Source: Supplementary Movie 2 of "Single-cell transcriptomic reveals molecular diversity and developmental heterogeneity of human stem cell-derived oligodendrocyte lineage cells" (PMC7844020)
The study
The authors put a reporter into the PDGFRα gene of the human embryonic stem cell line H9 (WA09), so that cells expressing PDGFRα, a marker of oligodendrocyte progenitor cells, also make cytoplasmic tdTomato and a surface tag, Thy1.2. They differentiate this line (PD-TT) towards oligodendrocytes, purify the tagged cells and study them by single-cell RNA sequencing.

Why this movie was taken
It is part of the basic description of the differentiating reporter culture. It shows unpurified, untreated PD-TT cells at day 65 of differentiation (the main text cites it for day 60), with a neurosphere at the centre of the image, on a coverslip coated with poly-L-ornithine and laminin. Live imaging on an EVOS FL Auto 2 at 37 °C, areas scanned every 20 min, over 18 h. The field is one view made of four adjoining tiles with visible seams. Frames are greyscale with dark cells on a light background; this may be inverted tdTomato signal, but the paper does not say. No printed clock or scale bar.

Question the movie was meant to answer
What do the reporter cells in and around the neurosphere look like, where are they, and how do they behave over time?

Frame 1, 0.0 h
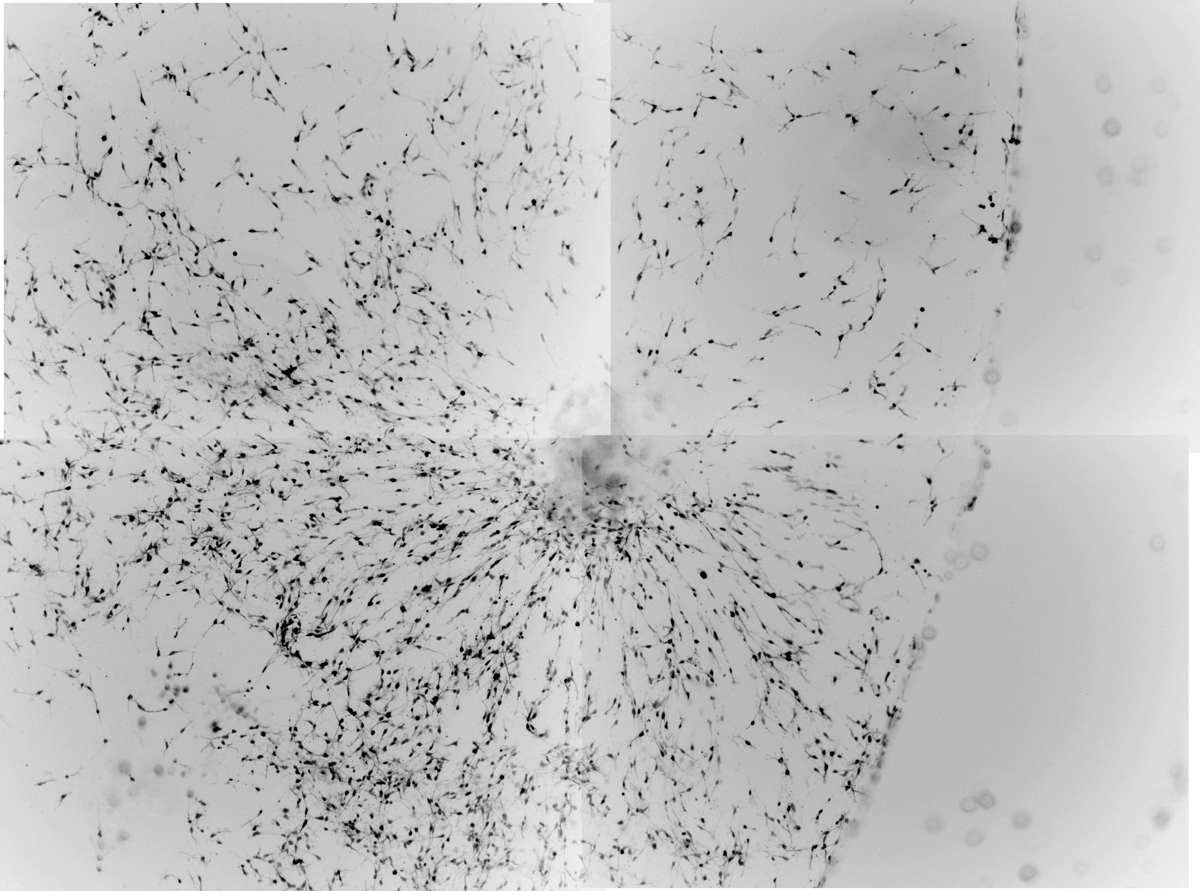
Human stem-cell-derived neural cells have spread from a plated neurosphere over a laminin-coated coverslip, and those that have switched on PDGFRα should carry cytoplasmic tdTomato. PDGFRα is the receptor through which PDGF drives oligodendrocyte progenitors (OPCs) to divide, survive and migrate; in other work, migrating OPCs are typically bipolar, gripping laminin through integrins, and grow more branches as they mature. The movie asks where the reporter cells sit and how they behave over 18 h.

If the contrast is inverted tdTomato, as seems likely, reporter-positive cells already number in the many hundreds, and neurons, astrocytes or other reporter-negative cells between them would go unseen. Near the sphere, the cells have small bodies with one or two long processes and line up radially, as expected of cells that migrated outward, perhaps along unlabelled fibres. Farther out this alignment fades: cells point in many directions, some bear several processes, and some gather in tangles or curved bands. The outgrowth is uneven, dense on one side of the sphere and sparse on the other, and adherent cells stop at what is probably the coverslip edge. The sphere itself is thick and blurred, so its reporter content is hard to judge. One frame cannot show who is moving, or which way.

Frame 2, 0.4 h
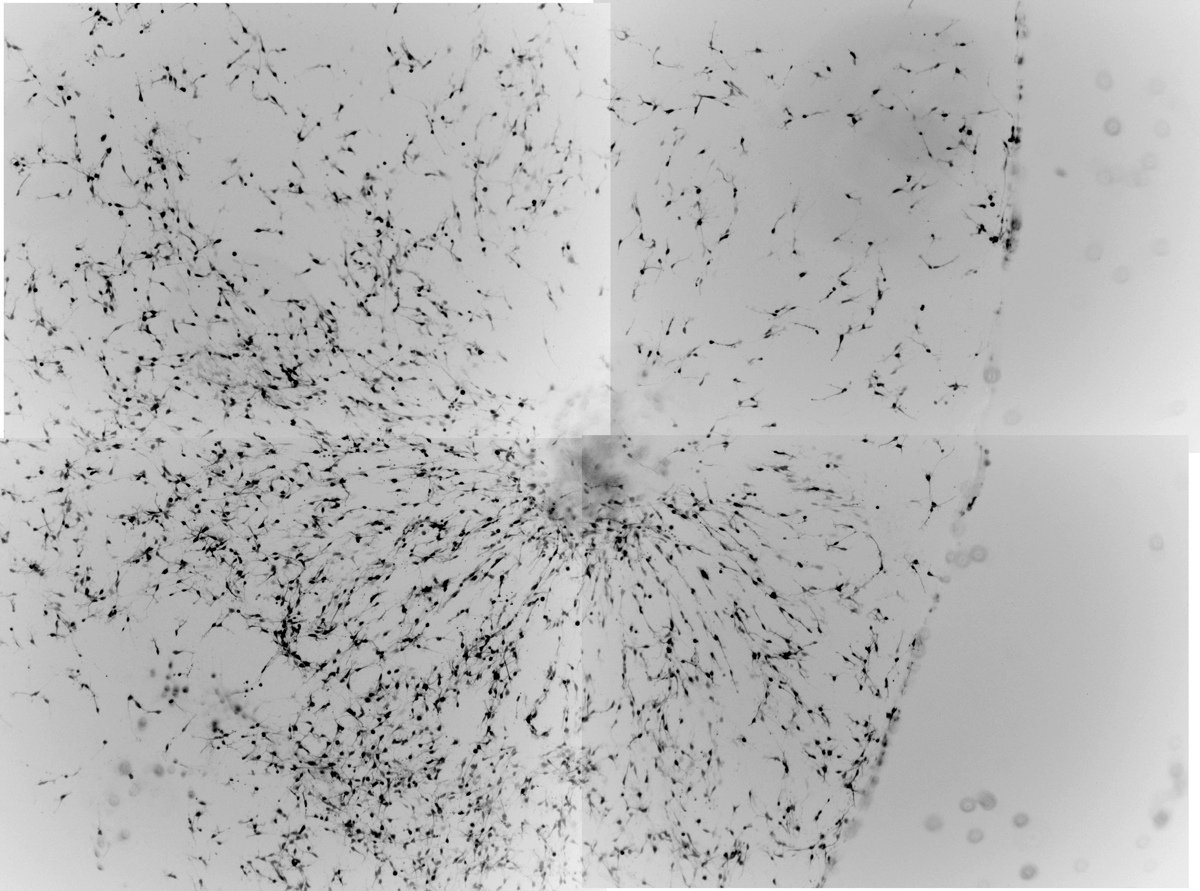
The reporter cells are already motile: within this first interval many process-bearing cells shift by up to roughly a body length relative to their neighbours and redraw their processes, both in the radial fan and among the scattered cells farther out. That is the pace expected of OPC-like cells, which in other work move by extending a leading process, gripping the substrate and then pulling the soma forward. Two frames cannot show a net direction, since small shifts occur many ways.

The culture is probably also proliferating. In the sparse outgrowth toward the coverslip edge, one smooth, round, process-free cell has become two touching bodies in the same place, as a cell in late mitosis would. Several other compact, round cells stay exactly in place; they may have rounded to divide, or lost traction because they are dying. The larger pattern holds: the radial streams, the curved band at the edge of the outgrowth and the small hooked cluster below the sphere keep their positions. So individuals exchange places within a stable layout, probably set by adhesion or by unlabelled cells and fibres beneath. The sphere's contribution remains unclear.

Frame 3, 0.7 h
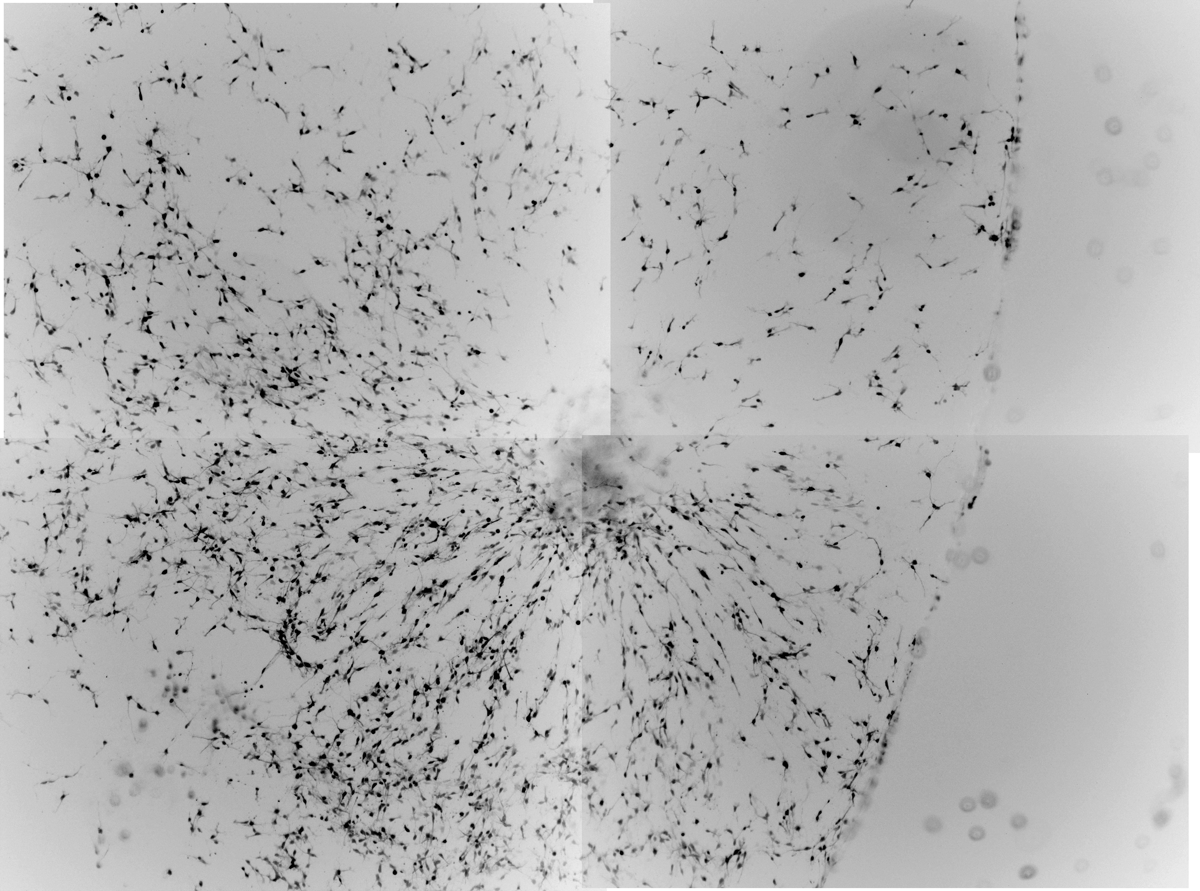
The reporter cells keep reshuffling at about the same pace, and no common outward or inward drift shows yet. In the radial fan, elongated cells change places along their existing lines, as expected if laminin contacts or unlabelled fibres guide them in either direction. Small groupings are looser than I implied: the hooked cluster below the sphere has partly opened as its cells shifted, while the denser curved band at the outgrowth edge persists with small internal changes. Weak contacts that cells readily make and break would probably explain both.

The pair of bodies on the sparse side now looks like two daughters finishing division: they are more distinct and a process is growing from the pair. Several other round, process-free cells again hold exactly the same spots without splitting or fragmenting, so whether they are in a slower mitosis or have lost their grip is open. A few reporter cells with processes can be made out against the blurred sphere, so some appear to lie on or within it, but none is seen leaving.

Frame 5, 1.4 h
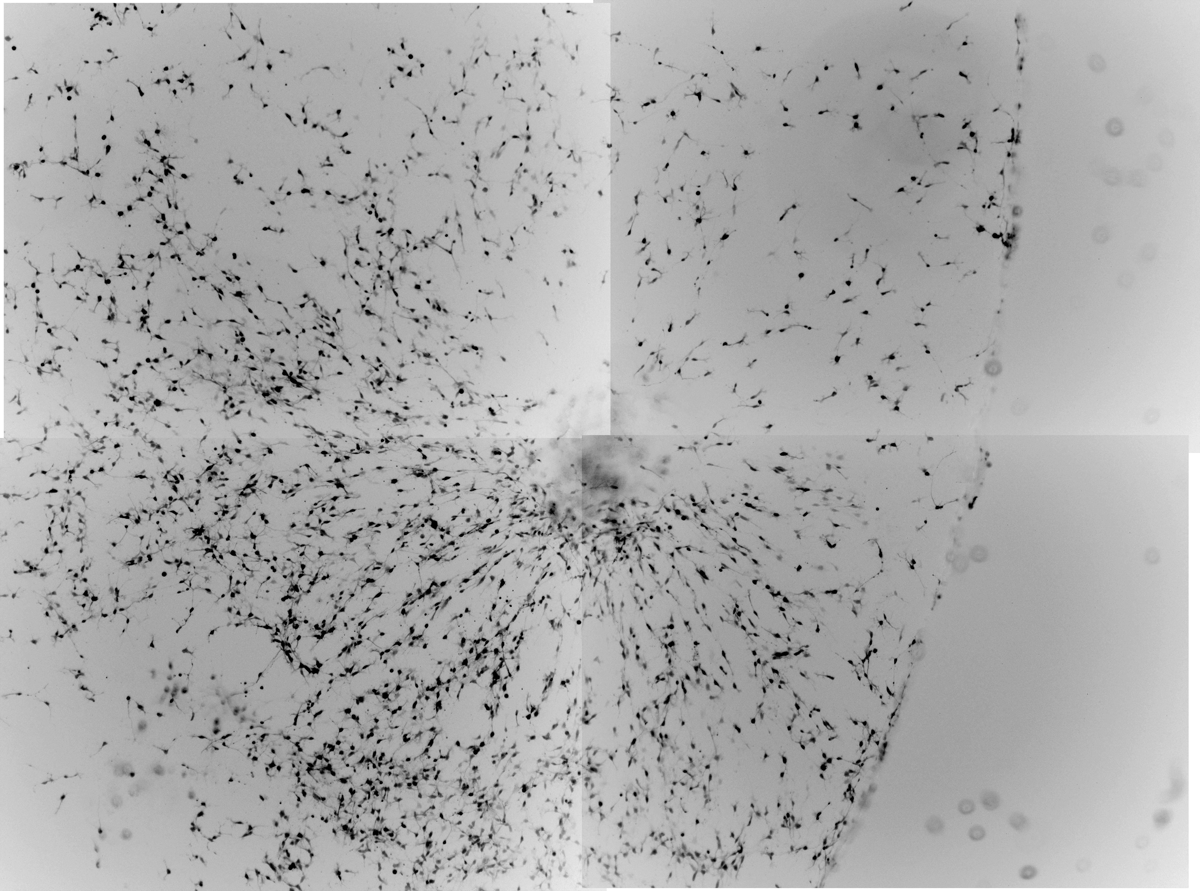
The reporter cells are still exchanging neighbours, and this now loosens one of the denser groupings. The curved band at the outgrowth edge has lost much of its hooked inner arm, leaving a shorter, straighter line of cells, so I overstated its stability earlier. Its cells probably hold each other by brief process contacts rather than firm junctions; a change in an unlabelled carpet beneath could also loosen them.

Division continues beside this movement. Among the scattered cells far from the sphere, a round cell that had not moved since the start splits into two equal bodies at about 1.1 h, still joined at 1.4 h. The earlier daughters on the sparse side have separated and both carry processes, so they return quickly to the migratory shape.

In the radial fan, cells keep their alignment while spacing along each line changes, and the cell-poor wedge beneath the sphere remains mostly open, without clear net flow. The isolated round cell in the wedge has not moved, divided or broken up. Because a similar round cell has just divided after at least 0.7 h, staying round does not mark it as dying.

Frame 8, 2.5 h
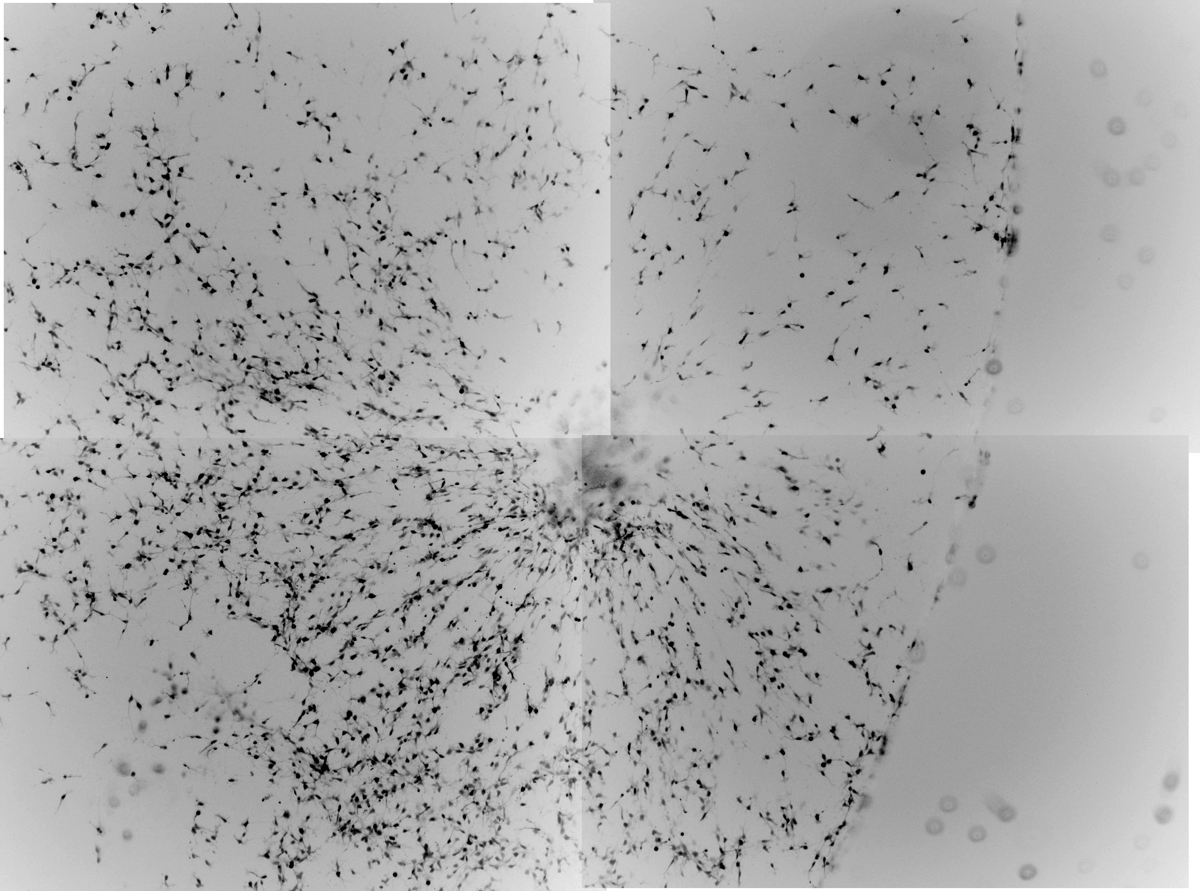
The reporter cells are dividing as well as crawling, and the round cell in the wedge beneath the sphere shows it: after staying smooth and still for at least 2.1 h, it becomes two touching bodies by 2.5 h. It was therefore most likely in mitosis, not dying. Three other round cells, all among scattered cells where individuals can be followed, split at about 1.8 h, and the pair born at 1.1 h has moved apart. In the zebrafish spinal cord, newborn OPC daughters also move rapidly away from each other [PMC8766310]. Not every round cell divides: two fade from view at about 1.8 h, perhaps by detaching.

The band at the edge of the outgrowth holds its line against the open patch. Its cells rearrange, and long processes that reached into the patch at the start have become hard to see, without cells filling it. Thin processes are becoming sparser on both sides of the fan, so retraction is probably general. Farther along the margin, cells have drawn into a denser knot.

At the probable coverslip edge on the sparse side, the clump present since the start stays in place. The radial fan keeps its alignment, still without clear net flow.

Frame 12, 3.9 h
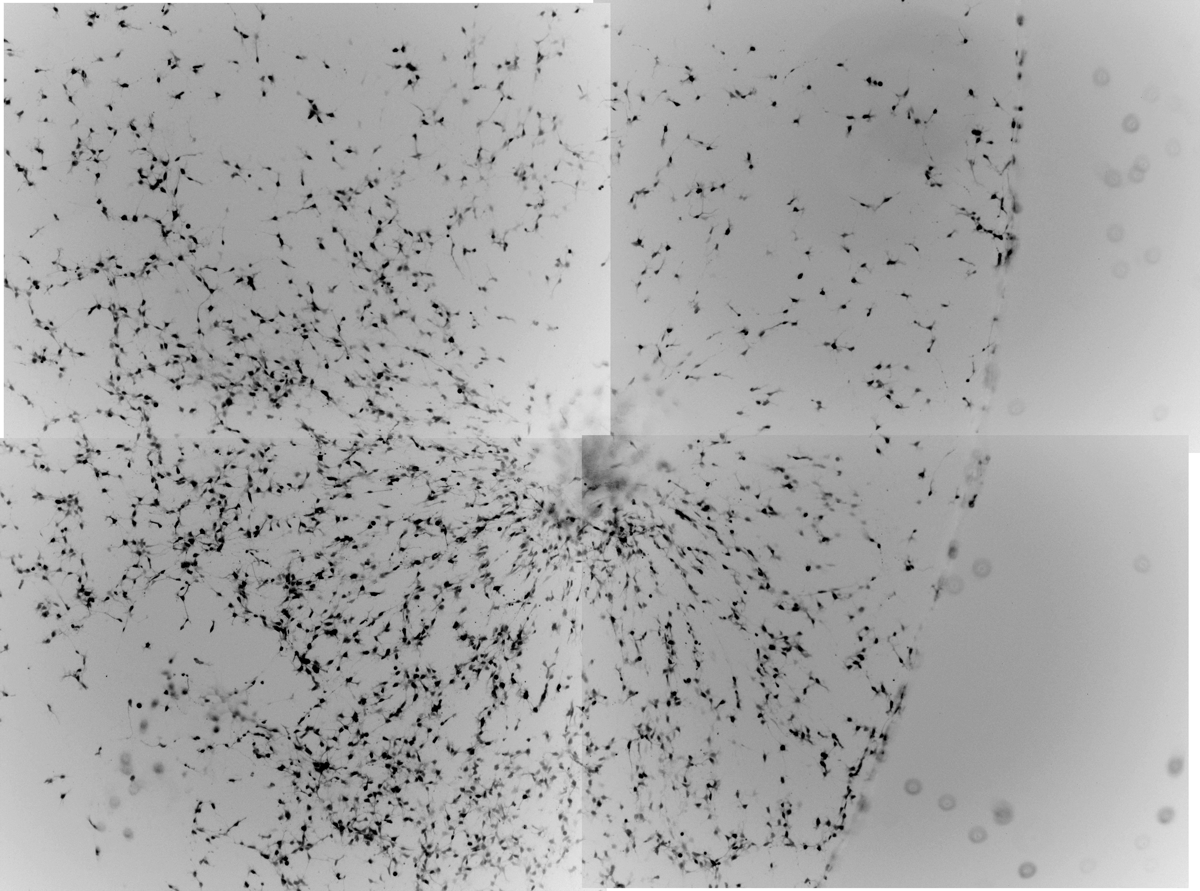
The reporter cells are now sorting into files and small clusters, which makes the outer half of the radial fan patchier. On the side of the fan nearer the coverslip edge, cells that were fairly evenly spread stand in several strings with clearer lanes between them, and on the denser side gaps open between clumps. The change builds gradually over 1.4 h. Cells probably follow shared tracks, such as unlabelled axons or glia, and pause where they touch; mutual adhesion could give the same pattern. Nearer the sphere the radial alignment persists, still without clear net flow.

Proliferation continues. Four more round cells split, at about 3.2 h (two), 3.5 h and 3.9 h. One of them had carried processes, withdrew them and stayed round for about an hour before dividing, the sequence expected of mitotic rounding. In the wedge, the two daughters have regrown processes and begun to part.

The band beside the open patch has rearranged into a compact group and a chain along the margin, while the patch stays largely empty. This again suggests a boundary in the substrate rather than one made by fixed cells. At the probable coverslip edge, the standing clump opens into a chain of cells reaching inward, so gathering there is reversible.

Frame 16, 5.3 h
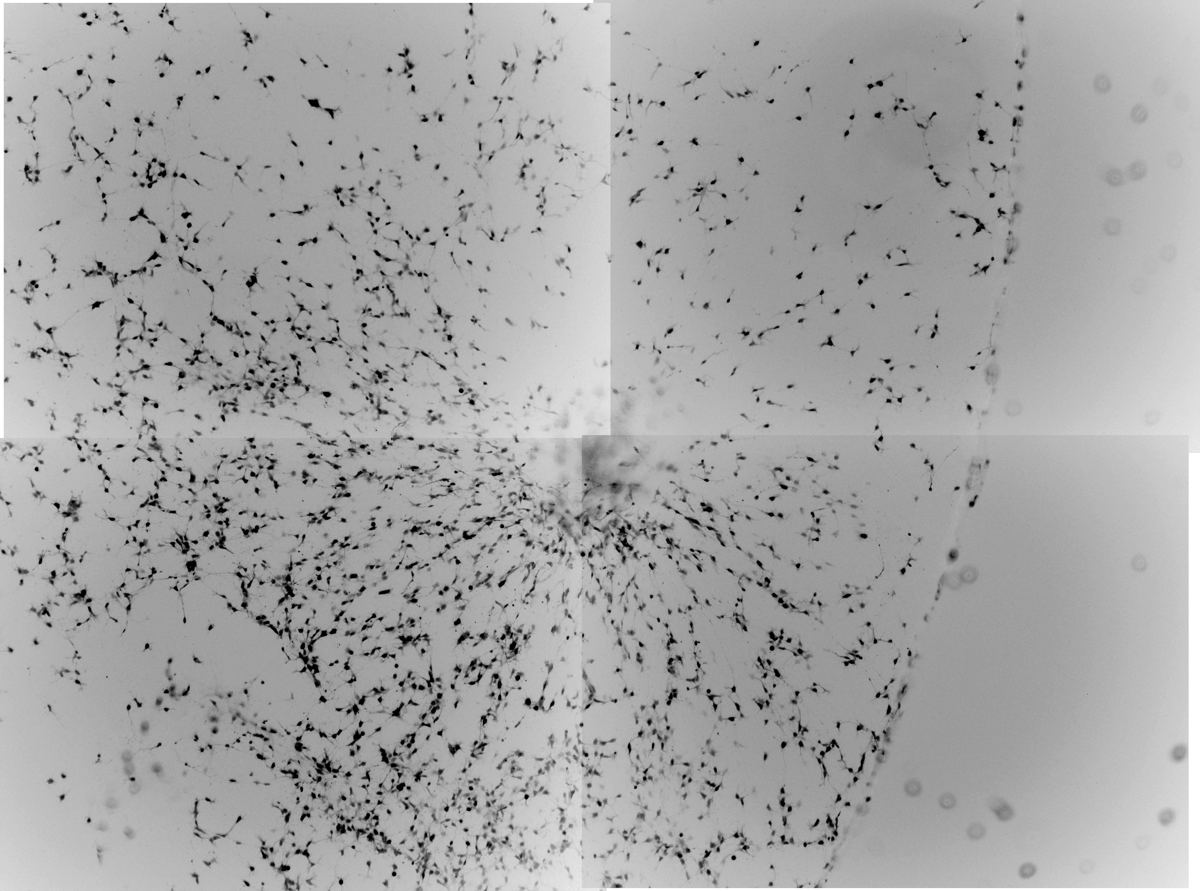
The reporter cells beside the open patch are pulling together into compact knots, joined by thin processes and a straighter chain along the margin. Over 1.4 h the margin cells go from a loose, uneven line to a nearly continuous file, while a knot farther along persists and sends fine strands to its neighbours. Tension through adhering processes would straighten a boundary like this; cells lining up on a hidden axon bundle could too. One process from that knot reaches into the patch and stays out, with a cell body near its end, neither advancing nor retracting, so probing followed by retraction is not the only behaviour there.

The cells are also losing fine processes: the area these cover has fallen by about a third since the start, on every side of the sphere, while cell bodies stay sharp. Retraction is therefore more likely than a focus change. Two more round cells divide, at about 4.6 h and 5.3 h.

Sorting elsewhere is reversible: several files in the fan's outer half nearer the coverslip edge have broken up, and a crowded group on the denser side has loosened. I therefore overstated a field-wide move into files. Near the sphere, alignment holds, again without clear net flow, so local contacts probably form and dissolve within lasting guidance.

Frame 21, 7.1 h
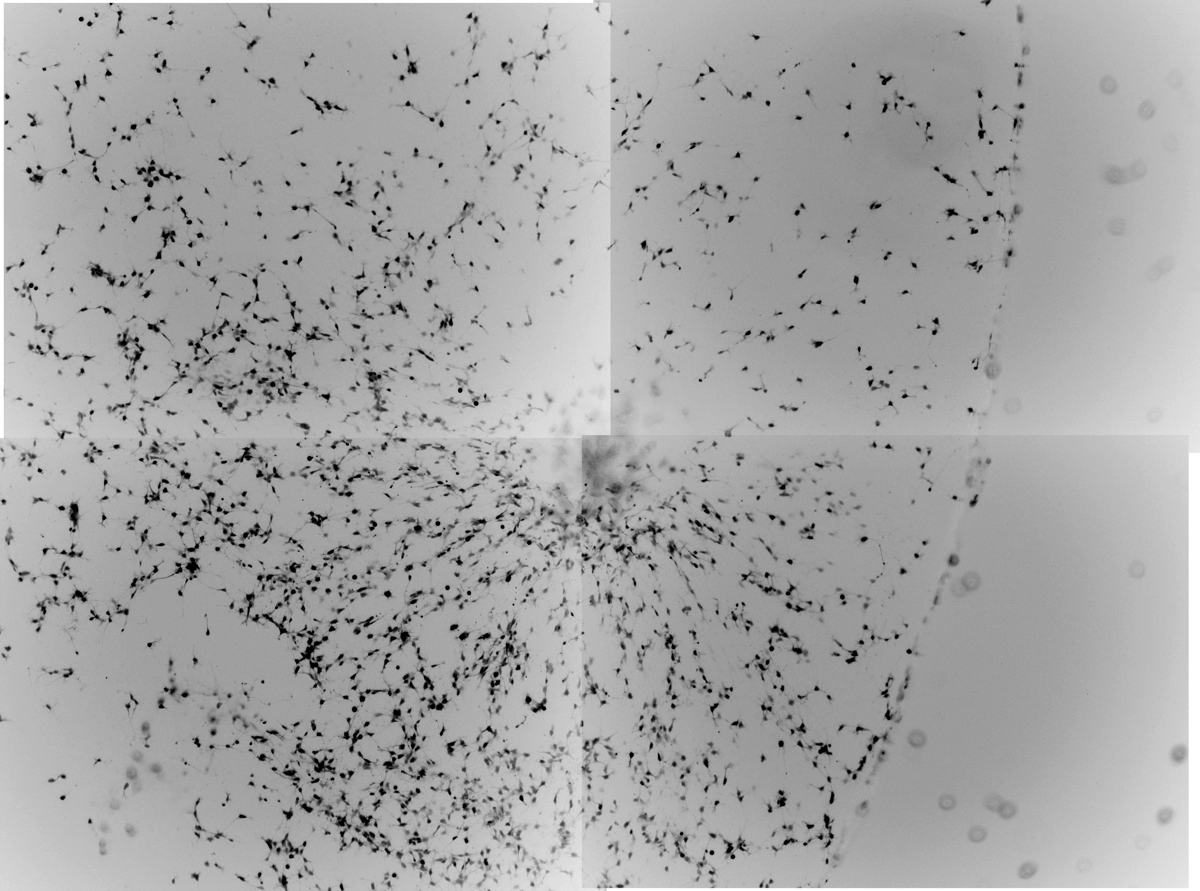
The reporter cells along the open patch are still balancing contraction against crawling, and the straight margin file has not lasted. Within the first 0.7 h its cells draw into a star-shaped knot near its far end. By 7.1 h that knot has loosened and the boundary is uneven again. Cells pulling on one another through adhering processes would explain this better than a permanent track such as an axon bundle, though a moving unlabelled layer is possible.

The long process reaching from the neighbouring knot holds for about an hour. Then, between 6.4 and 6.7 h, the cell body near its end draws back toward the knot and leaves only a thin thread in the patch, so that advance was reversible after all. The patch still does not fill. Toward the outer side of the culture, one clump becomes denser and more compact, so some contacts may be stronger.

More cells in the fan now look compact with short processes, perhaps from pausing or the continued loss of fine processes. No cell is seen to split in this interval, but far from the sphere one rounds up by about 6 h and stays round and still, as a cell entering mitosis would. Radial alignment near the sphere persists without obvious net flow.

